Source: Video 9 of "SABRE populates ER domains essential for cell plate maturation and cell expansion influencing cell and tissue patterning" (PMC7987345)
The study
SABRE is a gene found throughout eukaryotes and known from seed plants to affect cell expansion and division plane orientation. The authors delete it in the moss Physcomitrium patens and use live imaging to ask where and how it acts in growth and division of protonemal cells (filaments that grow at the tip of the apical cell).

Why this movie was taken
To compare the endoplasmic reticulum (ER) during cell division with and without SABRE. Left panel, labelled control; right panel, labelled sabre null (∆sabre, early stop codons inserted in SABRE). Both cells express SP-GFP-KDEL, a marker of the ER lumen, shown in greyscale; the ER marker also outlines the nuclear envelope. Each frame is a single confocal focal plane through the middle of the cell, one every 3 min; the printed clock runs from 0 to 120 min. Played at 5 fps. Scale bar 5 µm. A magenta arrow in the movie was added by the authors.

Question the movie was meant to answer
How is the ER arranged in the cell over the course of division, and does this differ between control and sabre null cells?

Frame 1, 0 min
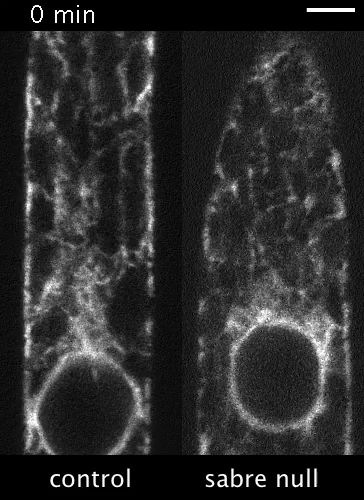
Each panel shows a protonemal cell preparing to divide. Protonemal apical cells extend at the tip and divide crosswise, leaving a subapical cell behind. SP-GFP-KDEL fills the ER lumen, which is continuous with the space inside the nuclear envelope, so a single marker reports both the ER network and whether the nucleus is closed. In plant mitosis generally, the envelope breaks down, ER membranes regroup around the spindle, and the phragmoplast then guides vesicles to build a cell plate, with ER tubules threading through it. The experiment asks whether the ER follows this course without SABRE.

Both cells are still before envelope breakdown: an unbroken rim of marker encloses a dark nucleoplasm, though the basal end of the control nucleus lies outside the view. In the control, a dense strand of ER runs from the nucleus toward the tip, and the envelope is drawn up slightly where they meet, perhaps by cytoskeletal pulling. A short spur into the nucleus is probably an envelope fold. The null cell gathers ER as a cap on the tip-facing side of a rounder nucleus. Both have cortical ER and a mesh around dark spaces, probably chloroplasts and vacuoles. The null's domed tip is in view, the control's is not, so this frame alone cannot compare cell length or tip ER.

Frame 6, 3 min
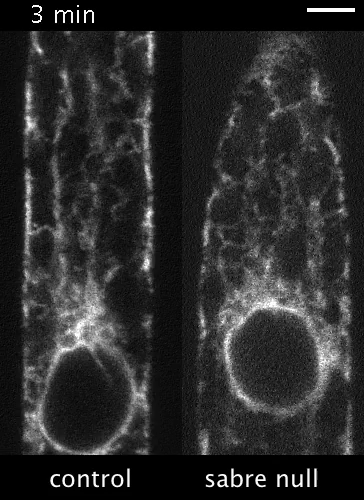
Both nuclei shift toward the tip with their envelopes still closed, so neither cell has entered open mitosis. The null nucleus advances about 1.5 µm while bright patches along its lower side wall stay put, so this is movement within the cell rather than drift. The control nucleus also shifts tipward, bringing its basal rim just into view, and it looks narrower in this plane. Moss apical nuclei generally track the growing tip along microtubules, and such transport probably continues here.

In the control, the spur has lengthened into a line running several micrometres into the nucleoplasm from the tip-facing pole, where ER is densest. This strengthens the reading of an envelope fold, perhaps pressed inward by microtubules gathering there before breakdown. The null shows no comparable fold, but one plane could miss it. Its perinuclear ER remains a diffuse tipward cap, also reaching along one flank, and elsewhere the network rearranges in both cells without a clear division-related change.

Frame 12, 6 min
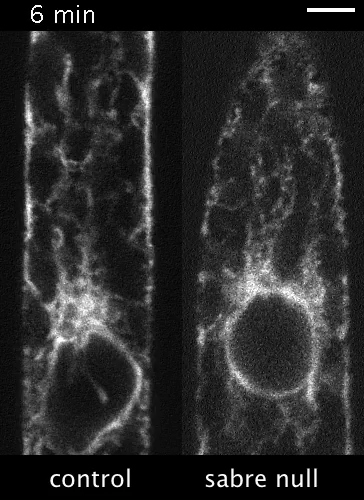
Both nuclei are being deformed while their envelopes still exclude lumenal SP-GFP-KDEL, so they remain before envelope breakdown. The control nucleus has lost its smooth oval outline: one flank straightens, the other bulges, and the rim tapers basally, though its basal end lies at the edge of the view. The ER at its tip-facing pole thickens into a compact mesh. The null condenses ER at the same pole, its diffuse cap becoming brighter and feeding into strands that run tipward. Its nucleus moves another 1.5 µm or so toward the tip, with slightly flattened shoulders and a short tail of ER trailing from one basal corner.

In moss protonemata, prophase microtubules are known to gather mainly on the tip side of the nucleus, and they probably concentrate the ER and strain the envelope here. The control's internal line now ends in a bright bead and fades near the pole, as expected if the fold is partly leaving the focal plane. So far, the null shows no clear failure to polarise its ER.

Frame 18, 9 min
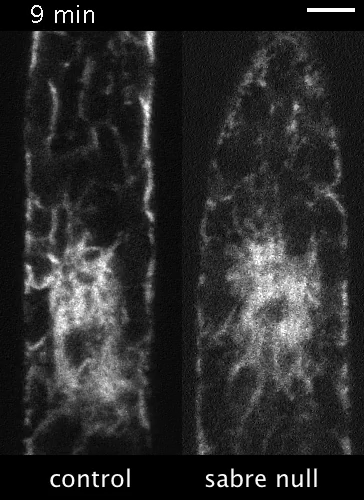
Both cells have entered open mitosis: within one 3 min interval, each closed nuclear rim gave way to a dense ER mass. SP-GFP-KDEL stays inside the ER lumen, so signal where nucleoplasm was dark probably means that envelope and ER membranes have moved in around the forming spindle, rather than that marker has leaked. Each mass still surrounds a dark pocket about 3 µm across, smaller than the old nucleus and tipward of its centre, probably where chromosomes or spindle microtubules exclude ER.

The control's ER forms a long, meshed sheath along the cell axis, dense at both ends of the pocket. The null's is shorter, broader and more diffuse, with strands trailing basally. This could reflect differing spindle shape, stage or focal plane, so it is not yet a SABRE effect. Breakdown in the same interval probably reflects how the movies were aligned, but the null clearly can open its envelope and gather ER around the division site.

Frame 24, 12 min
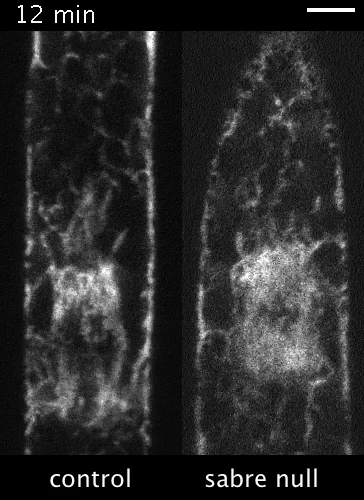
The ER is now sorting along the division axis in both cells, much more completely in the control. The control's single sheath has resolved into two masses, one at each end of a depleted zone about 5 µm long. The tipward mass is compact with a flat tip-facing edge, the basal one is looser and split in two, and a thin strand along one flank still joins them. In other plant cells, ER gathers at the spindle poles on entry into metaphase and is largely excluded from the chromosomes at the equator (pole gathering: PMC10360171), so the control is probably in prometaphase or metaphase. Without a chromosome or microtubule marker, early anaphase remains possible.

The null's ER has tightened from a ragged mass into a broad barrel with denser ends, and its basal strands have thinned. Its equator is already about a third dimmer than the ends, with small dark patches, but lumenal marker still fills most of the spindle region; the control's equator has fallen by at least 60%. This could mean weaker ER exclusion without SABRE, but a slightly earlier stage or an off-centre plane would look similar.

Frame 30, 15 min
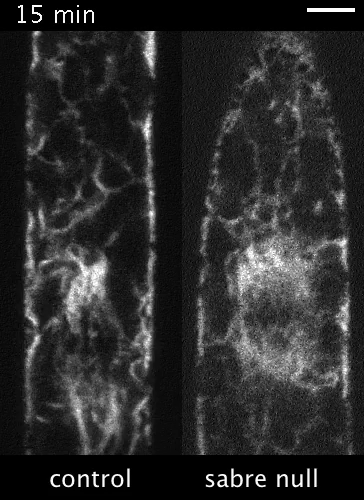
The control's ER is reshaped around its two poles, while the null now begins a similar two-way split. The control's tipward mass narrows from about 6.5 to 4 µm and tapers toward the depleted zone, with curved strands reaching from it to the side cortex. Its basal ER has become long, cable-like strands running basally out of view. ER probably follows spindle-pole microtubules here. The two masses lie about 13 µm apart, within about 1.5 µm of their earlier spacing, so the ER gives no firm sign of anaphase elongation and a metaphase spindle remains likely; the narrowing could partly reflect a shift in focal plane.

The null's barrel now has a dim band across its middle, between a denser tipward mass and a looser, curved basal one. This makes a complete failure to exclude ER from the equator less likely, and a lag more plausible. Exclusion still looks weaker: marker remains in the band, and both masses stay broad and diffuse, without the control's long strands. Whether that is loss of SABRE, timing or focal plane is unresolved.

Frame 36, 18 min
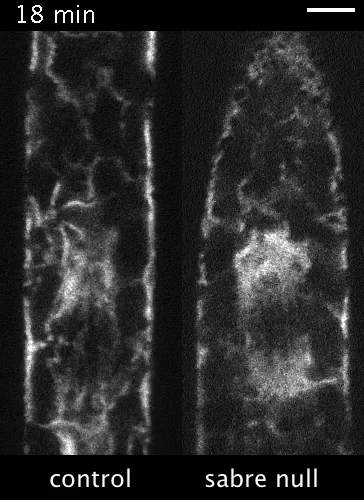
The null now clears ER from its equator, probably as its spindle elongates and chromosomes separate in anaphase. Its dim band has widened to a depleted zone about 4–5 µm long, and its two ER masses have moved apart from about 9.5 to 13 µm. The tipward mass has condensed into a compact cap, the basal one has narrowed and is tethered to one side wall by a strand, and only faint marker lingers between them. This supports a lag over a failure of ER exclusion, and suggests that the two-pole sorting can occur without SABRE.

The control's depleted zone has also lengthened, to roughly 6 µm, crossed by faint lengthwise wisps. Its tipward ER broadens again and opens into two flanks around a dimmer core, perhaps surrounding arriving chromosomes, while its basal strands give way to a looser mesh ending in a transverse strand and thick cable. Neither equator shows a cell plate or the dense ER expected with a phragmoplast.

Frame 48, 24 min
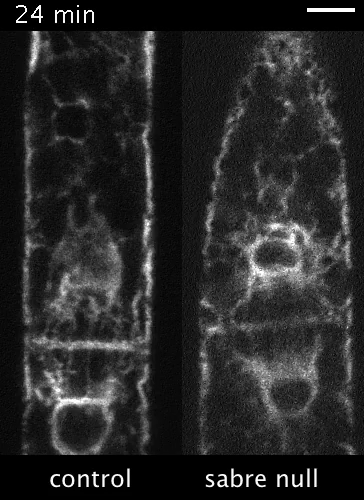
Both cells move into telophase and cytokinesis, rebuilding daughter nuclei while ER returns to the equator. By 21 min, the control has a closed basal daughter envelope and an ER band spanning nearly the full cell width. That nucleus then rounds up, lengthening from about 3 to 5.5 µm, probably through nuclear import and chromatin decondensation, as the band becomes denser and straighter. Faint lengthwise strands link the band to the nuclei, probably ER aligned with phragmoplast microtubules. The control's tipward ER shows no clear closed rim, probably because that nucleus lies off this plane.

The null equator has no distinct band at 21 min, but by 24 min both daughter nuclei have rims and a thin, faint band crosses the cell. SABRE is therefore not essential for envelope reformation or for bringing some ER to the division site. The band's weakness could mean poorer ER recruitment around the cell plate, but the null's lag and focal position remain alternatives; in another cell from this study that makes SABRE, the ER band also starts faint inside the phragmoplast and brightens later. SP-GFP-KDEL reports ER here, not the plate itself.

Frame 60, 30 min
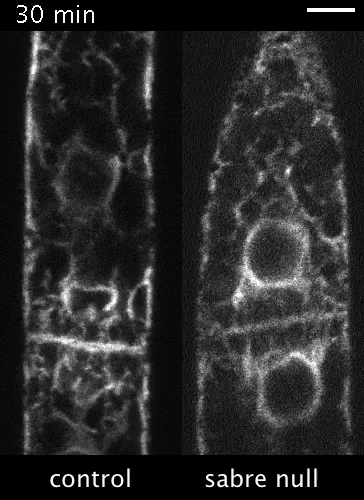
The daughter nuclei complete telophase in both cells, but only the control's move away from the division plane. A hazy nuclear rim emerges from its tipward ER mass by 27 min, confirming an envelope there, and by 30 min the near edge of that nucleus is about 14 µm from the band. The basal nucleus then retreats almost out of view. Motors on microtubules probably drive this separation. Near the band, the control's lengthwise ER strands give way to an irregular network and curved sheets around dark spaces, probably as the phragmoplast disassembles and vacuoles or plastids move in.

The null nuclei round up and swell to about 6.5–7 µm, probably through import and chromatin decondensation, but their near edges stay about 4 µm from the band. Fine lengthwise striations remain beside it, suggesting a persisting phragmoplast. The null's band now spans the cell, tilted, and is still brightening, though much fainter than its own nuclear rims. A band that is still filling could simply be younger, so its faintness does not yet separate delay from poor ER accumulation.

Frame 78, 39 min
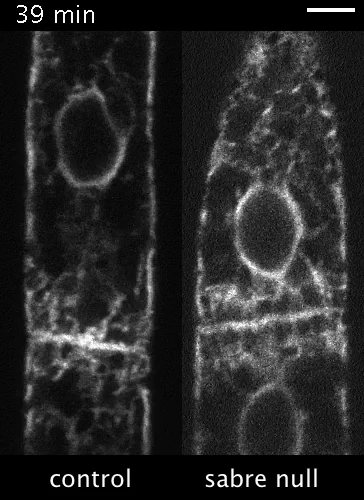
The null now catches up with the control, clearing its phragmoplast zone and separating its daughter nuclei. The fine striations beside its band, still hinted at near 36 min, give way by 39 min to a coarse ER mesh around dark spaces, probably as phragmoplast microtubules disassemble and organelles move in. These striations outlast the band's appearance by about 12 min, against 6 min or so in the control, so the phragmoplast phase itself looks prolonged rather than only late. Another null in this study, with labelled tubulin, also keeps its phragmoplast longer than wild type. The near edge of the null's basal nucleus moves about 3 µm from the band; its tipward nucleus shifts a little over 2 µm at its centre and lengthens from about 6.5 to 9 µm, probably through continued growth and microtubule-based pulling.

The null's band keeps brightening and now matches its nuclear rims, whereas the control's has changed little since 30 min. ER therefore accumulates late and slowly at the null's division site, although focus could contribute.

The near edge of the control's tipward nucleus moves on about 2.5 µm, to roughly 17 µm from the band, as the nucleus lengthens from about 6 to 9.5 µm; a neighbouring body, probably a plastid or vacuole, dents its envelope.

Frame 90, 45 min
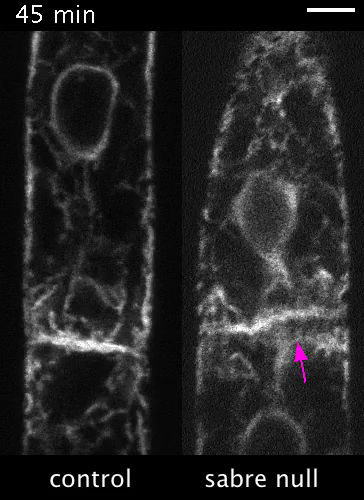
The null's new division site starts to lose its shape. Its ER band, straight though tilted at 39 min, is kinked near mid-cell by 42 min and a shallow S by 45 min, bowed tipward near the authors' arrow. The control's band stays straight and bright while the mesh around it opens into larger dark spaces, so a simple lag does not readily explain the buckling.

SP-GFP-KDEL shows ER, not plate, but ER this closely aligned probably follows a plate that is bending. Without SABRE, the young plate may gain stiffening wall polymers such as callose too slowly to resist cytoplasmic forces once the phragmoplast disassembles. In another pair from this study, callose stain reaches the control plate within about 8 min of imaging but the null's only after about 25–30 min. That control plate is itself S-shaped before callose appears, so bending need not be unique to the null. Pulling by ER strands is another possibility: the null's tipward nucleus, about 1.5 µm farther tipward, has become teardrop-shaped, trailing ER toward the band, and a strand also joins the band region to the basal nucleus. The tipward nucleus's hazy interior probably reflects a plane grazing the envelope rather than leakage. The null's basal nucleus and the control's tipward one also keep retreating.

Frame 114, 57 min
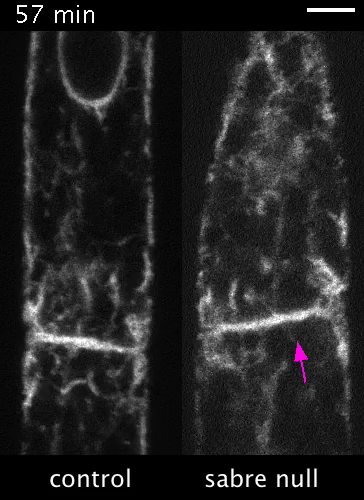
The null's division site bends further, then largely recovers its shape, so the buckling was temporary. The S-bend in its ER band is deepest around 48 min, persists through 54 min, and is nearly gone by 57 min, leaving a straight band tilted a little under 10° and now as crisp and bright as the control's. ER this closely apposed probably reports a plate that has tightened and stiffened. In flowering plants, callose is thought to help spread and mature a soft plate (PMC8825336), and in another cell of this study, a control, a bent plate straightens as callose stain rises. Late wall deposition without SABRE would therefore fit, but nothing in this movie reports callose.

Pulling remains possible too: the ER strand between the null's tipward nucleus and band thins by 51 min and is lost from this plane by 54 min, just before the band straightens.

The control's band stays straight throughout. Its tipward nucleus advances about 5.5 µm, while the null's basal nucleus leaves the view. The null's tipward nucleus becomes a diffuse ER patch without a rim, probably because it left the focal plane rather than reopened its envelope.

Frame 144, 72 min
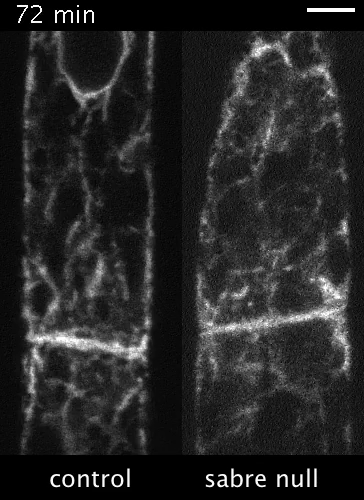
Both division sites now hold their shape, as expected if the plates have joined the side walls and are maturing into cross walls. The null's ER band keeps its tilt but does not buckle again. It runs as one straight line almost to both side walls, with nearly the brightness and width it had at 57 min, and the control's is equally steady. The ER that gathered during cytokinesis therefore stays with the new wall in both cells, rather than dispersing once division ends.

The control's nucleus stops retreating: it reaches about 27 µm from the wall by 66 min, then slips back about 1 µm. Its smooth basal end becomes a point from which ER strands extend basally, suggesting cytoskeletal tethers now balance the tipward pull. In the null's apical cell, the diffuse ER patch opens into strands around dark spaces, probably vacuoles or plastids. No nuclear rim returns to this plane, so the nucleus's fate cannot be judged. The null's dome has advanced out of view and its outline broadens behind it, so tip growth probably continues, by roughly 3 µm since the start.

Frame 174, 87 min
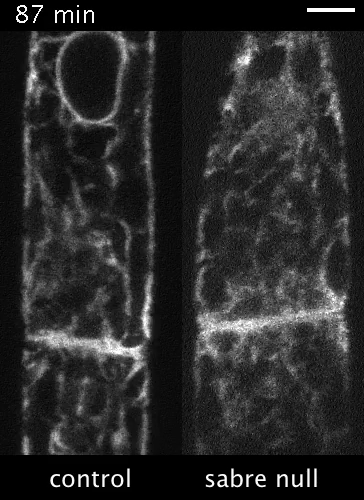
The control's apical nucleus now swings back toward the new cross wall and then pauses, so the forces positioning it pull both ways. It moves about 2.5 µm basally, mostly between 75 and 78 min, then holds roughly 23 µm from the wall, which does not move. Its pointed basal end rounds off, and nearly the full envelope comes into view as an oval about 9.5 µm long. A basal pull along cytoskeletal strands probably drew it back, and the rounding suggests that tension then eased.

Both division sites stay straight while cytoplasmic ER keeps remodelling around them. The null's ER band keeps its tilt and brightness, but the cytoplasmic mesh on both sides thickens and merges with it by 87 min. This fits a stable cross wall with persistent ER alongside, still less sharply set off from its surroundings than the control's. A hazy ER patch forms toward the null's tip, which is now beyond the view, without a clear nuclear rim, perhaps a sheet or a grazed envelope.

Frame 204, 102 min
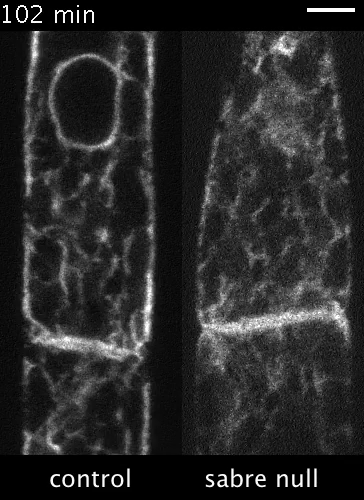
The control's apical nucleus resumes its slow return toward the new cross wall. It moves another 2.5–3 µm at a fairly even pace, its near edge ending about 20.5 µm from a stationary wall. An ER strand meets its basal end at 90 min, and by 93 min one basal corner is drawn to a point that later rounds off. The ER probably shares the cytoskeletal tracks that pull the nucleus basally, though it may only follow them.

In the null, the hazy apical ER patch becomes rounder, about 5–6 µm across, and shifts slightly basally. Its near edge lies roughly 18 µm from its wall, the same range as the control's nucleus, so this is more likely the nuclear envelope grazed by the focal plane than a loose sheet, though no rim confirms it.

The null's tilted division site stays straight, and its ER band looks sharper as the neighbouring mesh disperses after 96 min. ER crispness at the wall now resembles the control's, leaving the transient buckling as the clearer difference.

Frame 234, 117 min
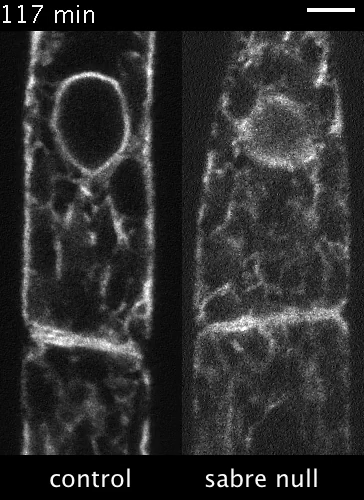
The null's apical daughter nucleus proves to have a closed envelope: a full rim emerges from the hazy patch by 108 min and sharpens by 114 min around a nucleus about 7.5–8 µm across. The nucleus had therefore left the plane rather than broken down. Its still-hazy interior probably means the plane lies off-centre, not that lumenal marker has leaked. Its near edge sits about 16.5 µm from the cross wall, so a nucleus without SABRE can move away from the plate and hold a place in its cell for this long. Where it finally settles is not shown; in this study's longer ER movie, nuclei of two other nulls later drift basally, close to the wall.

The control's nucleus continues basally, ending roughly 18 µm from the wall. Its basal end, still rounded at 114 min, is drawn to a point by 117 min where ER strands converge, suggesting renewed cytoskeletal pulling.

Both cross walls stay straight. Their ER bands are now similar, each about 1.2 µm wide, slightly broader than in the hour after division. Lengthwise streaks within the control's band may be ER lining both faces of the wall, but they do not resolve into steady separate lines.

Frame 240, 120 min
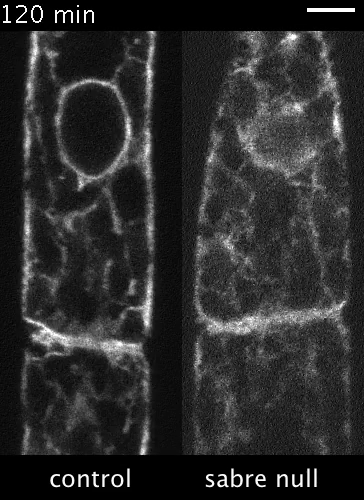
Both apical daughter nuclei shift slightly toward the new cross wall, by about 0.6 µm in the control and 0.5 µm or less in the null, leaving their near edges roughly 17 and 16 µm from it. The control's pointed basal end rounds off again, keeping only a small ER spur at one side, so the pull inferred at 117 min was brief or has moved. In the null, a thin ER strand now runs from near the nucleus almost to the wall, perhaps along a cytoskeletal track. Its rim is patchier on the tipward side, probably because of focus.

Both division sites hold their position. One end of the control's ER band frays, with a strand curving tipward along a side wall, probably ER rearranging rather than the wall moving.

In this pair, the envelope is rebuilt without SABRE and the apical nucleus leaves the plate, then starts to return as the control's does. The null differs most in its prolonged phragmoplast-stage ER, its slow ER accumulation at the division site and its temporary buckling.

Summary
The ER and nuclear envelope share one lumen, so SP-GFP-KDEL follows both as each cell divides. At 0–6 min both cells have closed nuclei, with ER gathered on the tip side. By 9 min both envelopes open and ER surrounds the probable spindle. ER then sorts into two polar masses, by 12 min in the control and 18 min in the null, perhaps guided by microtubules. Daughter envelopes re-form at 21–30 min while ER returns to the equator as a band, apposed to the presumed cell plate. The control's band appears by 21 min and is close to full brightness by 30 min; the null's appears at 24 min, matches its nuclear rims at about 39 min and levels off near 50 min. The null's band buckles from 42 min, most at 48 min, and is nearly straight by 57 min. The daughter nuclei move away from the division site, earlier in the control. The control's apical nucleus retreats to about 27 µm from the cross wall at 66 min, then returns to about 17 µm. The null's leaves the focal plane, then reappears with a closed rim, ending about 16 µm away.

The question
The movie answers this partly. It shows the course of ER arrangement clearly: perinuclear cap, spindle-associated mass, polar masses, then equatorial band and new envelopes (0, 12, 18 and 24 min). The null follows the same sequence but differs in three ways: ER is more diffuse and leaves the equator later (12–18 min), the equatorial band fills more slowly (about 25 min, against about 10), and the band buckles temporarily at 42–54 min. By 120 min the bands are similar in width and brightness. A late start explains part of this, but not readily the slow filling or the buckling. Two other nulls in the study's longer ER movie also buckle. One cell per genotype, one focal plane and no plate, chromosome or microtubule marker mean that this movie alone cannot assign these differences to SABRE.

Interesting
1. The null's division site bends after its ER band spans the cell, then straightens (42–57 min). The plate may stiffen late. In a separate pair from this study, callose stain reaches the null's plate well after the control's, and a bent control plate straightens as callose arrives. The bending is clear; the cause is a guess, and bending is not unique to the null. Imaging ER, plate membrane and callose together in many cells would test it, as would rescue with SABRE.

2. Fine striations beside the null's band are still hinted at near 36 min, about 12 min after the band appears, whereas the control's give way within 6–9 min. Phragmoplast disassembly is therefore probably slow, not just late, and the study's tubulin movie shows a null phragmoplast outlasting the wild type's. ER and tubulin markers in the same cells, timed from envelope breakdown, would show whether ER filling waits for disassembly.

3. The control's apical nucleus moves tipward until about 66 min, then returns, its basal end sometimes pointed where ER strands meet it. Opposing cytoskeletal forces probably position it. In the longer ER movie, two nulls' nuclei later go much nearer the wall, so SABRE may affect the balance beyond this movie's two hours. The reversal is clear; the mechanism is not. Brief microtubule or actin depolymerization, or kinesin mutants, would test it.

